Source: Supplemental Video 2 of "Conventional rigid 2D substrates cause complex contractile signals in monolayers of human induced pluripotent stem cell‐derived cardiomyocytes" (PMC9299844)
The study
The authors grow human induced pluripotent stem cell-derived cardiomyocytes as monolayers or single cells on surfaces of different stiffness (glass or plastic, collagen-like hydrogel, or detached sheets). They film the spontaneous beating and analyse the movement in space and time.

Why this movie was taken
The text cites Supplemental Videos 1 and 2 together, in the section on a monolayer on fibronectin-coated tissue culture plastic. Contraction was filmed in bright field at 100 frames per second, without a fluorescent marker, and analysed with the MUSCLEMOTION algorithm, which measures movement from changes in pixel intensity. This file has no detailed caption. It is a single false-colour panel that appears to be such a processed motion map, with dark blue/black probably meaning little pixel change and orange to white meaning large change. No drug is mentioned. The cell line (Cor.4U or iCell2), exact field size (perhaps about 300 µm across) and playback timing are not confirmed; no clock or scale bar is visible.

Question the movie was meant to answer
How does movement vary over time and across the field as the monolayer beats?

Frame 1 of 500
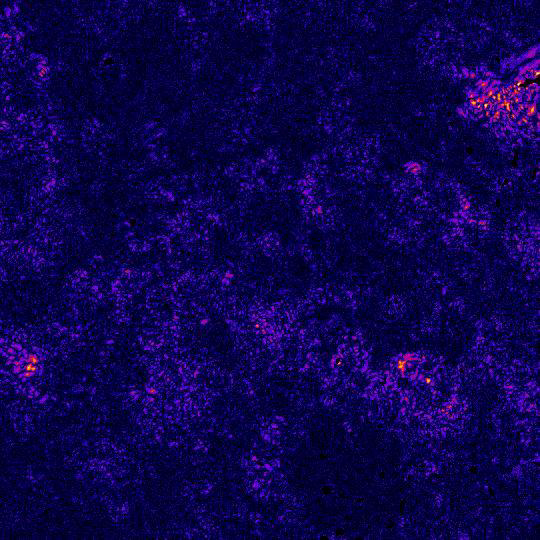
The monolayer is mostly quiet here, probably between beats or at the start or end of one, with signal confined to a few patches of cells. It is a sheet of human iPSC-derived cardiomyocytes anchored through fibronectin to rigid plastic. In such cells, a spontaneous action potential opens L-type calcium channels, and the entering calcium triggers further release from the sarcoplasmic reticulum. Calcium binding to troponin lets myosin pull on actin, and the cells relax as SERCA and the sodium-calcium exchanger clear calcium. Gap junctions spread excitation, while adherens junctions and desmosomes pass force between neighbours. Because the plastic hardly yields, a shortening cell can move mainly by stretching or dragging its neighbours, so even a synchronously excited sheet may move unevenly. The movie tests how that motion is distributed over each beat.

Most of the sheet shows weak, grainy signal, but one cell cluster at the upper-right margin is clearly brighter, and two smaller clusters, at the left margin and lower right, are moderately so. These cells may be contracting, being pulled, still relaxing, or sitting slightly away from the position the map is measured against; one frame cannot separate these. The map reports movement rather than force or calcium, and strongly textured cells score higher for the same movement, so dim regions are not necessarily inactive.

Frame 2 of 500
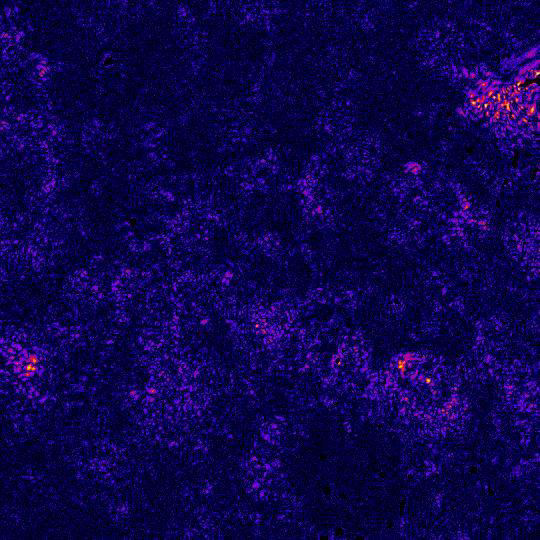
The sheet did not visibly change its mechanical state: no contraction begins or spreads, and the same few cell clusters keep the strongest signal at nearly the same strength. The slight shifts in the weak, grainy signal elsewhere are no larger than flicker. If playback keeps the 100 frames per second of the recording, only about 10 ms has passed, short compared with the hundreds of milliseconds over which such cells usually contract and relax.

Even the fine pattern inside the strong clusters persists, so it is not random noise. This would fit cells sitting slightly displaced from a reference position, which is what MUSCLEMOTION reports when every image is compared with one reference image (PMC5805275), perhaps through incomplete relaxation or slow drift. These clusters may therefore be displaced but nearly still. Steady movement across both frames remains possible.

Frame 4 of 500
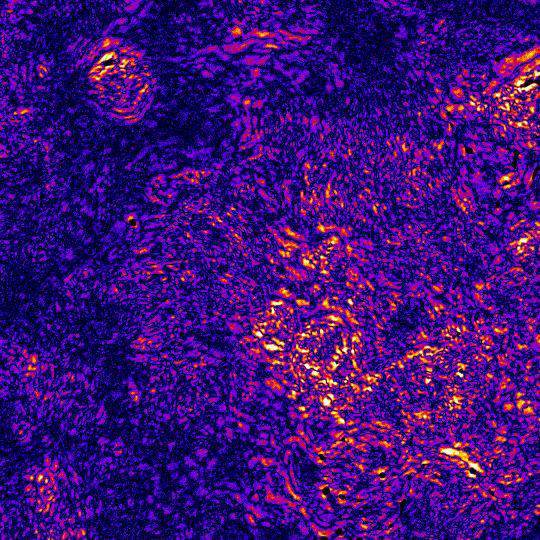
The monolayer has begun a beat: movement rises from near rest to almost the whole sheet within two frames, about 20 ms if playback matches recording. An action potential has probably spread through gap junctions, so calcium-activated myosin is now shortening many cells together.

Faint movement appears first, at frame 3, in widely separated places, including a thin curved strand at the lower right, a small group at the lower left and strands near the upper margin, then everywhere. The cells along the lower margin are slightly ahead and the left margin slightly behind, but there is no clear travelling front. Paced monolayers of this kind conduct at about 0.2 m/s (PMC7511828), which would cross 300 µm in under 2 ms, so the unevenness probably reflects mechanics or unequal delays between excitation and shortening more than electrical delay. In that study too, spontaneous contraction began at several sites although excitation travelled one way. Stronger or better-aligned cells may drag weaker neighbours, although optical texture also contributes.

The strand, nearly silent before, is now among the strongest movers, as is a rounded cell group that seems to shift as a unit. The two moderate clusters noted earlier no longer stand out, so their resting signal did not predict where the beat would be strongest.

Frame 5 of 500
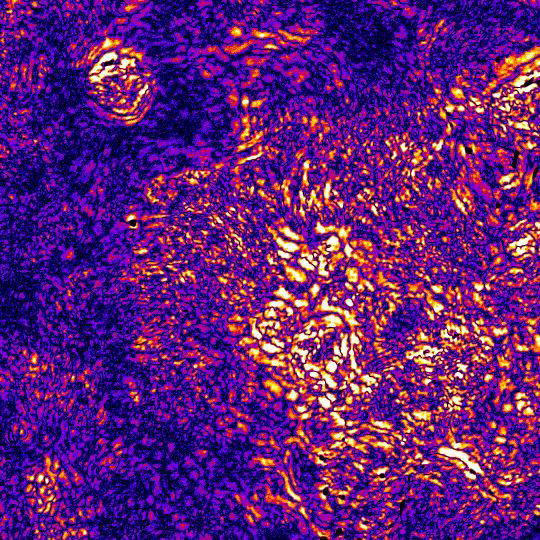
The sheet is still in the contracting phase of the beat: rising cytosolic calcium is probably recruiting more cross-bridges, so shortening builds up. Movement grows most in the cell clusters at and just below the centre, while the rounded group and curved strand also strengthen. In the central clusters, fine grains broaden into wide patches, as expected when cell edges move farther from their resting positions; if the map compares successive frames instead, the cells are speeding up.

The pattern intensifies in place rather than travelling, which supports uneven mechanics over slow conduction. Cells far to the left also gain, but only about half as much as the central ones, and the cells beside the rounded group gain least. These quieter cells may be excited but shortening less because adhesion and opposing neighbours restrain them, or they may be weaker or simply low in texture. The strongest clusters begin to saturate, hiding differences among them.

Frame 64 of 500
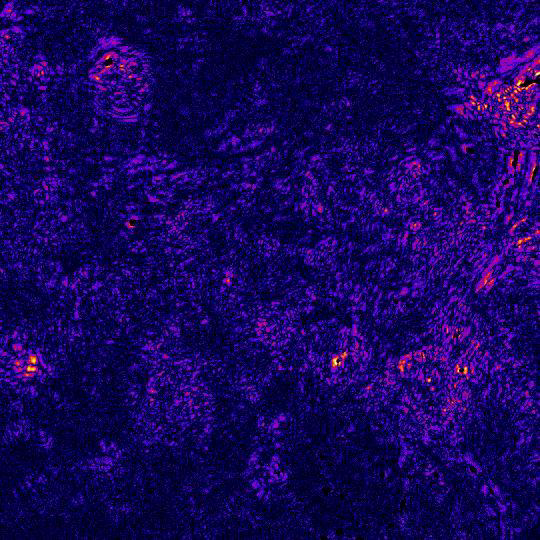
The monolayer has completed most of a beat and is now nearly relaxed, probably because SERCA and the sodium-calcium exchanger have lowered calcium and cross-bridges are detaching. Movement stays high through about frame 35, falls steeply by frame 54, then tails off; at matched playback the main part of the beat lasts roughly 0.5-0.6 s. Between the first peak and that fall the sheet as a whole never pauses, dipping by only a few percent, where cells near their turning points would give little signal if the map showed speed. Displacement from a reference is therefore favoured.

The strongest movement shifts from the central cells to those nearer the lower margin, then to the upper centre and right side. The upper-central cells fall to about half their early signal near frame 21 and strengthen again, perhaps because they shorten early and are later pulled by neighbours. Lower cells settle first; right-margin cells linger. The left side, modest at first, keeps building for about 0.1 s and the upper left becomes strong, so the cells there are not held still throughout the beat. Small residual clusters probably reflect incomplete return or drift.

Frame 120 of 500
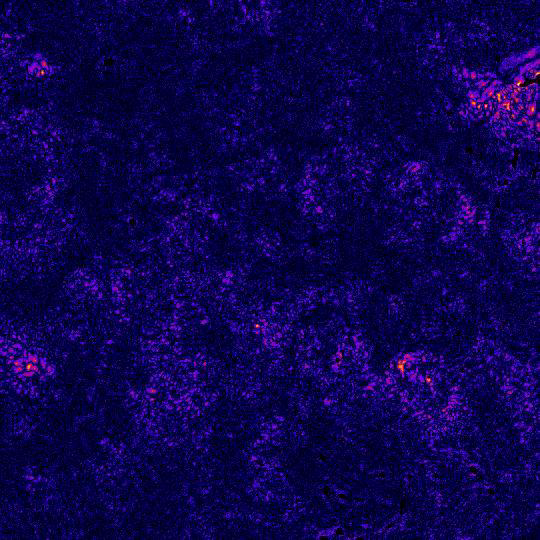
The monolayer finishes relaxing and rests in diastole until the very end of this interval. The last movement drains slowly: the aligned strands at the right margin and then the rounded upper-left group fade until about frames 92-100, and the sheet then stays quiet. Full mechanical return therefore takes about 0.9 s at matched playback. This slow tail could reflect late calcium removal, since pluripotent stem cell-derived cardiomyocytes have low SERCA and slow calcium kinetics (PMC4055054), or gradual elastic recoil of stretched neighbours.

Pacemaker currents and spontaneous calcium release are probably moving the membrane toward threshold, invisibly to this map. At frame 120 itself, the curved lower-right strand and a small lower-left group brighten faintly, the same places that moved early in the first beat, so the next contraction is probably starting.

The upper-right margin cluster and the smaller left-margin and lower-right clusters keep much the same signal after the rest settles, while a small upper-left cluster is brighter than before the beat. Such persistence fits lasting offset or slow drift from a reference position better than active tension, though independent motion of loosely attached cells remains possible.

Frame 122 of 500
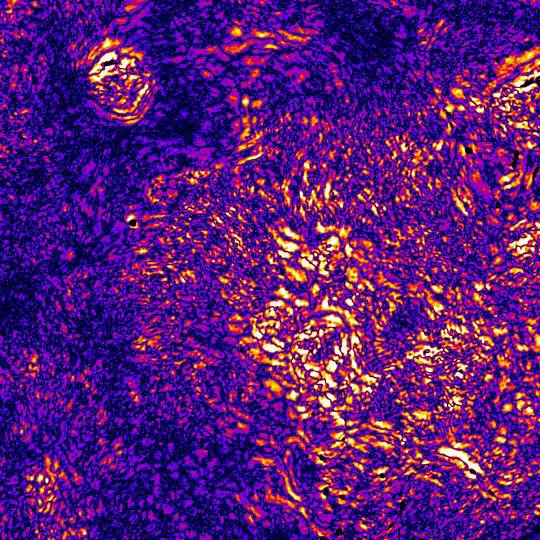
The monolayer is in the upstroke of its second beat. Pacemaking has probably brought some cells to threshold, and the action potential has reached the whole field through gap junctions. The faint start at frame 120 becomes widespread movement at 121, then strengthens sharply by 122. The two onsets lie about 117 frames apart, roughly 1.2 s or 51 beats per minute at matched playback, plausible for spontaneous iPSC-cardiomyocytes; one interval cannot show how regular the rhythm is.

The same regions lead again: the curved lower-right strand and the small lower-left group move first, and the rounded upper-left group and central clusters quickly become strong, while much of the left lags. This repeatability points to fixed differences in cell strength, alignment, adhesion or coupling rather than chance, although fixed optical texture or a repeated excitation route could contribute.

The resting clusters behave differently from the beating groups. The left-margin cluster, bright at rest, changes little as its surroundings move, fitting a passive offset, whereas the lower-left group was almost silent at rest and now moves strongly. The upper-right cluster strengthens, so it takes part in the beat, shortening or being pulled.

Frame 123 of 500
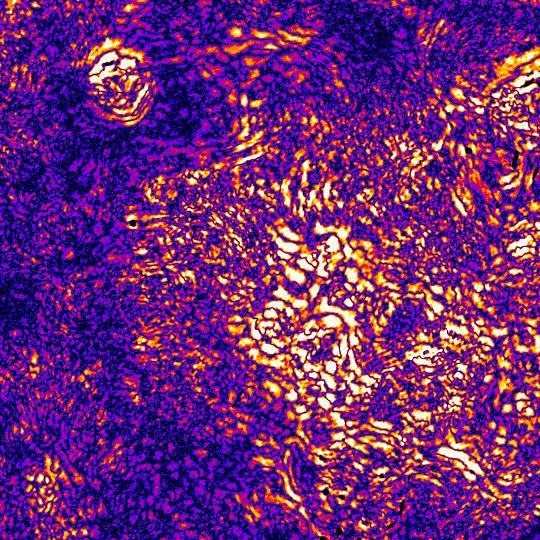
The monolayer is shortening further in the upstroke of its second beat, probably because calcium released from the sarcoplasmic reticulum is still recruiting cross-bridges faster than they detach. The same central, lower-central and right-hand cells intensify in place: their narrow streaks widen into saturated patches at unchanged positions, as expected if cell features move farther from rest. The thin dark lines between patches are probably where intensity differences change sign, so patches should not be read as individual cells.

Cells left of centre and an oblique strand above them now join more strongly, while the sheet farther left gains only modestly. This could be contraction pulling on progressively more distant neighbours, or weaker cells becoming detectable as they shorten; a short conduction delay is not excluded. The stage closely resembles the first beat's build-up, supporting a reproducible mechanical layout.

The lower-left group keeps strengthening with the beat. The left-margin cluster rises only about a quarter above its resting level, so its signal still looks mostly like an offset.

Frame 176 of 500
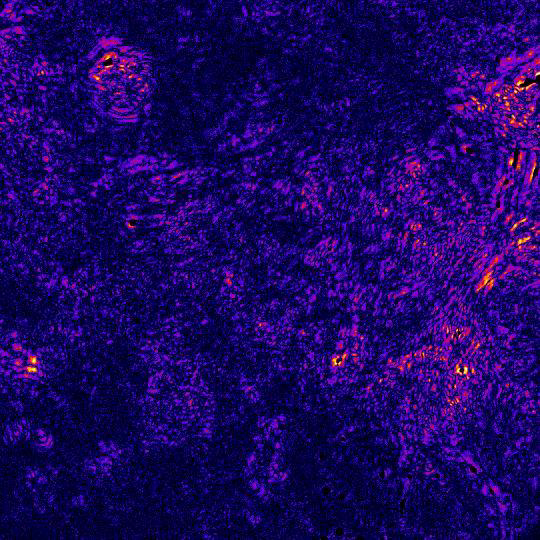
The monolayer completes the main part of its second beat and reaches late relaxation, presumably as falling calcium lets cross-bridges detach. Movement stays high through about frame 155, then collapses by frame 167, within roughly 0.1 s at matched playback; by frame 176 it is only a weak tail, strongest in the right-hand cells and still present in the rounded upper-left group.

The first beat's sequence repeats: upper-left cells join after the centre, upper-central cells weaken as lower cells peak near frame 141, then the upper-central and right-hand cells strengthen while lower cells settle. Even the fine pattern matches the first beat almost exactly at the same phase, which strengthens the case for stable mechanical differences. In the upper-central dip the signal halves rather than returning to rest, and the pattern that follows is quite different, so cells may swing to a new position as later-pulling neighbours stretch them, although force is not measured.

The left-margin cluster stays bright while the beat fades around it, as a lasting offset would; the lower-left group has nearly gone dark, so its signal belonged to the beat.

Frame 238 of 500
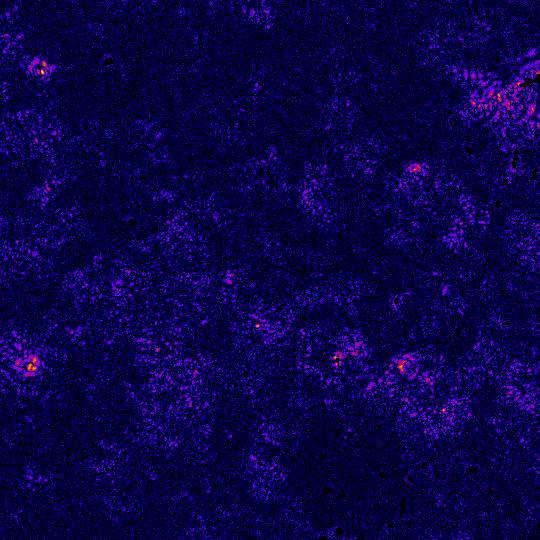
The monolayer finishes relaxing from its second beat and enters diastole, presumably as SERCA and sodium-calcium exchange remove the remaining calcium and stretched cells recoil. The right-hand cells and aligned strands lose most of their movement by frame 197, and the strands are nearly still by 207. The rounded upper-left group leaves a faint trace until about 217. Full return again takes roughly 0.9 s at matched playback, so the slow tail is repeatable.

No third contraction starts by frame 238, although a repeat of the first interval would place one within a frame or two. Pacemaker activity is probably bringing cells toward threshold unseen.

The left-margin cluster and the small upper-left one hold nearly steady while the sheet rests, and the upper-left one again emerges as beating movement fades. This favours a small offset from a reference position over active tension. The upper-right cluster, however, ends slightly dimmer than in the previous diastole, as does the sheet as a whole, so slow drift between beats is probably part of the resting signal.

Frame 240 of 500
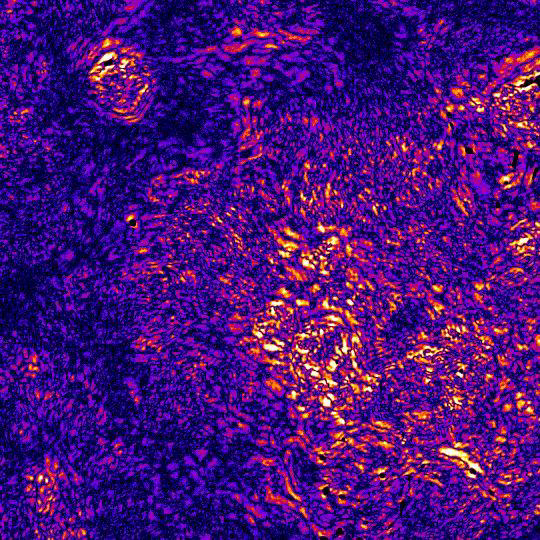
The monolayer begins its third beat on schedule: pacemaking cells have probably reached threshold again and excited their neighbours through gap junctions, so calcium-activated cross-bridges are shortening cells across the field. Faint movement appears at frame 239, most clearly in the curved strand, the lower-right half and the small lower-left group, and more weakly in the rounded upper-left group, the strands near the upper margin and the central cells, then strengthens sharply at 240. The two beat intervals are about 117 and 119 frames, roughly 1.2 s or 51 beats per minute at matched playback. This suggests a steady rhythm, perhaps because coupling lets one pacemaker region set the pace, though the map does not locate that region.

The lower-right cells lead a third time while the left margin lags, and the central cells again strengthen fastest. This strengthens the case for a fixed mechanical layout, with optical texture still a possible contributor. The small upper-left resting cluster keeps about the same signal at 240 while movement rises around it, so the cells there are not yet displaced much further, which argues against strong early shortening at that spot.

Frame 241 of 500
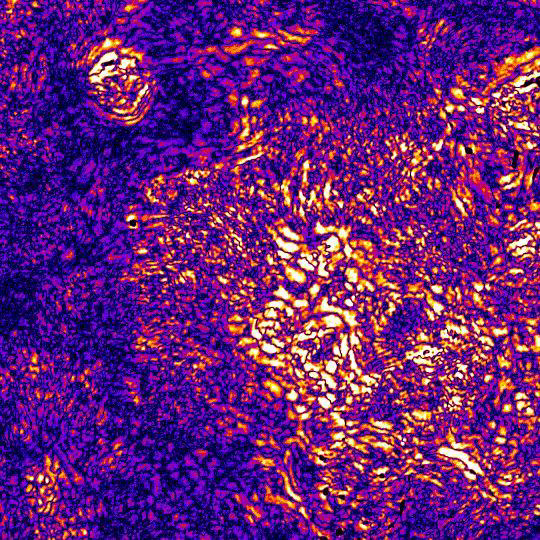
The monolayer is still shortening in the upstroke of its third beat, probably because calcium-bound troponin is letting more cross-bridges attach in cells already excited. The central and lower-central cells again strengthen most: their patches widen and saturate in place, while the aligned cells just above them and the oblique strand to their left join strongly. This repeats the build-up of the second beat one frame after its sharp rise, so the order of recruitment is reproducible, though a repeated activation route could also contribute.

Early movement does not predict how fast a region builds. The strands near the upper margin were among the first to move, yet change little now, perhaps because neighbours restrain them. A small pocket right of the centre stays quiet between strong movers. Opposing pulls may balance there, or its cells may be weak or poorly textured.

The lower-left group strengthens with the beat, and the left-margin cluster rises slightly above its resting level, so an offset at rest does not exclude beating or being pulled.

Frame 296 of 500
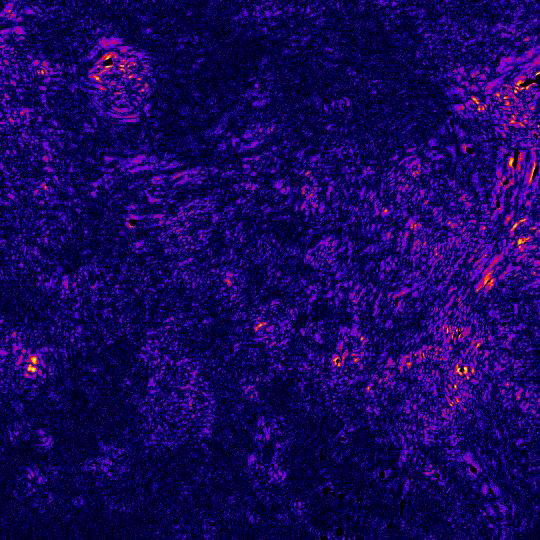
The monolayer completes the main part of its third beat and enters late relaxation, presumably as calcium reuptake and extrusion let cross-bridges detach and stretched cells recoil. The familiar order returns: the rounded group and its upper-left neighbours become strong by frame 250, the central cells weaken as lower cells strengthen near 259, and right-hand cells dominate by 269. Movement then falls steeply from about 273 to 287, leaving a tail at 296, mainly along the right margin and in the rounded group. Three similar sequences make a stable mechanical layout more convincing, but a fixed activation route remains possible.

The pocket right of centre stays relatively quiet even as the surrounding motion shifts. Continuously balanced pulls therefore seem less likely than firm anchorage, weak cells or low texture.

The lower-left group has faded with the beat, whereas the separate left-margin cluster above it remains bright. The first therefore beats and returns to rest, while the second probably carries an offset on which only a small beating signal is added.

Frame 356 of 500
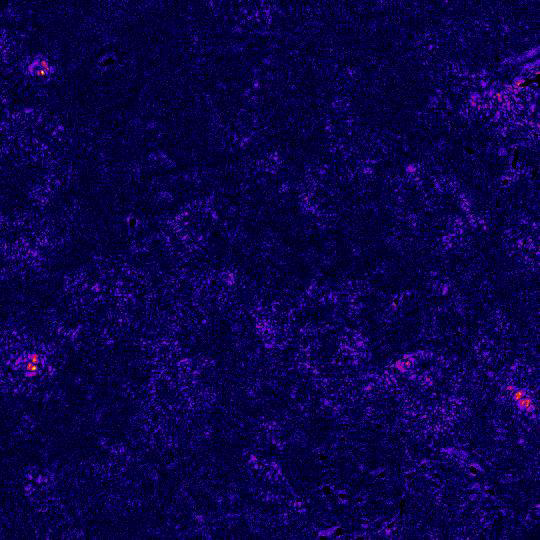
The monolayer completes relaxation from its third beat and rests in diastole, presumably as the last calcium is cleared and stretched cells recoil. Right-hand cells and their aligned strands lose most of their movement by frame 316, while the rounded upper-left group leaves a trace until about 330. Full return again takes roughly 0.9 s at matched playback, so the slow tail is stable across three beats.

By 356, faint movement returns along the curved lower-right strand, in the lower-left group and among other lower-margin cells, and only barely in the rounded group. The strand and lower-left group were the first to move at frame 120 as well. With the next onset due near 357, this is probably the fourth beat starting, though one weak frame cannot confirm it.

Small resting clusters change in different ways. The lower-right margin cluster keeps strengthening after the sheet settles, while the left-margin and upper-right clusters dim and the sheet's overall resting signal falls again. Unmasking by fading beats cannot explain this, so slow local shifts, perhaps of loosely attached or non-beating cells, and a slow drift of the sheet now seem likely.

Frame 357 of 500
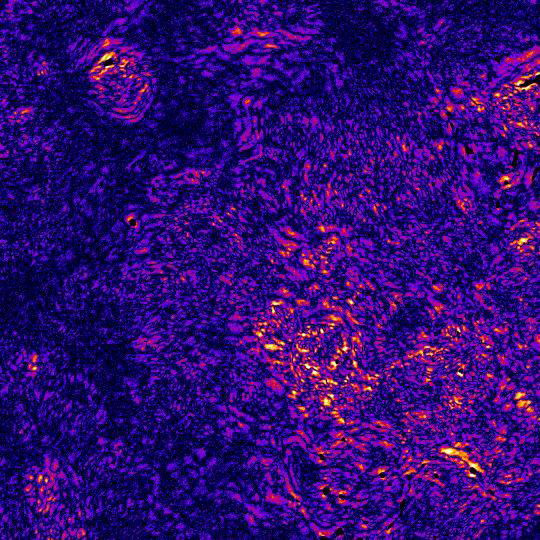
The monolayer is now clearly in its fourth beat. The pacemaking cells have probably excited the sheet again through gap junctions, and myosin is shortening cells across much of the field. Faint movement at 356 becomes widespread by 357, confirming that the earlier weak signal was the onset. Three intervals of about 117-119 frames, roughly 1.2 s at matched playback, make a steady rhythm more convincing.

The curved strand, rounded group and central cells are strong again, while the pocket right of centre stays quiet. Movement weakens from the centre toward the left, yet the lower-left group, already stirring at 356 before the centre moved, stands out beyond a weaker zone. Pulling by the central cells should fade with distance and should not arrive first, so this group is probably excited and shortening locally, although texture could hide motion between them.

The small upper-left resting cluster keeps its signal at onset and the left-margin cluster barely changes, so neither is an early mover.

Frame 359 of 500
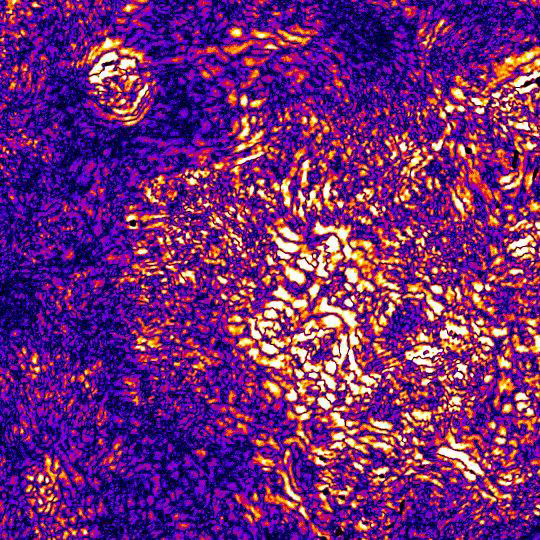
The monolayer is building its fourth contraction, as calcium already released in excited cells probably recruits cross-bridges faster than they detach. The central and lower-central cells begin to saturate by frame 358 and broaden in place by 359. Cells left of centre go from weak to strong over the same two frames, about 20 ms at matched playback. Both regions rise together at different strengths, which favours smaller or weaker movement left of centre over late excitation. The far left margin does lag the rest by just under one frame, so a short delay remains possible there.

Movement drops fairly abruptly at the oblique strand and just left of these cells. A purely elastic pull should fade more gradually, so anchorage, cell alignment or coupling may change there, or the texture may simply be poorer. The pocket right of centre stays comparatively quiet again.

The weaker zone beside the lower-left group strengthens along with it, so the group is not isolated; its earlier start remains the better evidence for local shortening. The upper-margin strands also strengthen, so their restraint in the third beat was not complete.

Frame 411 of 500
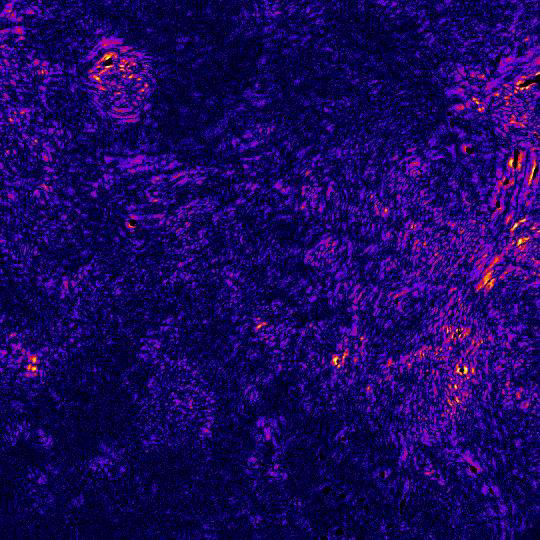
The monolayer completes the main part of its fourth beat and enters late relaxation, presumably as calcium reuptake and extrusion let cross-bridges detach. By frame 368 the upper-left cells join strongly. Upper-central movement then falls to about half by 374-376 while lower cells approach their peak, and it is strong again with the right-hand cells by 385. Lower cells are settling by 394, and most remaining movement collapses by 402, within about 80 ms at matched playback. At 411 a weak tail persists in the right-hand cells and rounded group.

The upper-central cells return with an almost wholly different fine pattern, so they are not simply retracing their first movement. Some small patches come near rest but most do not, which fits cells swinging to a new position as neighbours still shortening pull them another way. Movement over the whole sheet never pauses between its early peak and the collapse, which favours displacement over speed.

Patches beyond the left edge seen during the upstroke move strongly by 368, so that edge was probably a stage of the build-up rather than a fixed mechanical barrier.

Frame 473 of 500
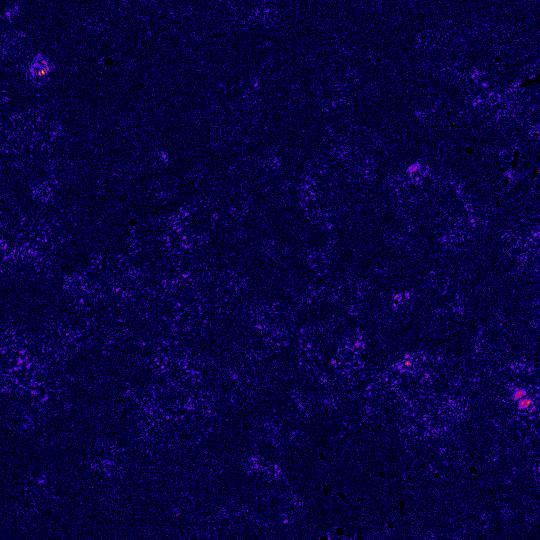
The monolayer finishes relaxing from its fourth beat and rests in diastole, presumably as remaining calcium is cleared and stretched cells recoil. The right-hand cells and aligned strands fade by frame 442. The rounded group stays distinct until 432, is faint at 442 and is quiet by 452, about 0.9 s after onset at matched playback. The streaks dim in place, as expected if cells creep back along one path, so this slow tail probably reflects gradual loss of tension or viscoelastic recoil.

No fifth beat has started by 473. The steady rhythm would place it within a frame or two, so pacemaker cells are probably nearing threshold.

The left-margin cluster, bright at 411, fades to a weak trace, and the upper-right cluster, the strongest resting signal at the start of the movie, is now faint. The sheet's resting signal is the lowest of any diastole, as expected if slow drift has brought it closer to the reference position. The lower-right margin cluster and a spot in the right-hand upper sheet instead persist during rest. Opposite changes in a quiet sheet suggest slow local shifts as well, perhaps loosely attached cells or debris, rather than sustained contraction.

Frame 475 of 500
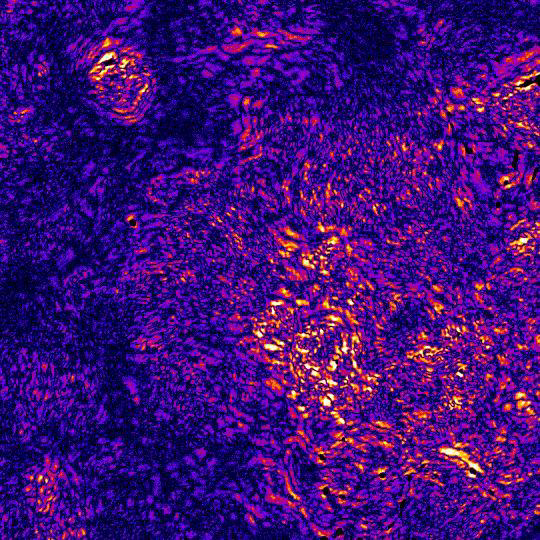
The monolayer begins its fifth beat on schedule, probably because pacemaking cells have again reached threshold and the action potential has spread through gap junctions. Weak movement at frame 474 strengthens sharply and widely by 475 as myosin shortens the cells. All four intervals are about 117-119 frames, roughly 1.2 s at matched playback. Variation is therefore about one frame, as expected if one stable pacemaker region, not located here, drives a well-coupled sheet.

The curved strand, lower-left group, rounded group, upper-margin strands and central cells have all started by 474, the strand and lower-left group most strongly, with quieter cells between several of them. Near-simultaneous starts in separated places favour local excitation and shortening over pulling from the centre alone, although poor texture could hide intervening motion.

The small upper-left resting cluster keeps its signal through 475 while its neighbours start to move. The lower-right margin cluster strengthens at 474 and clearly at 475, so it is not just loose material unaffected by the beat: it shortens or is carried with it.

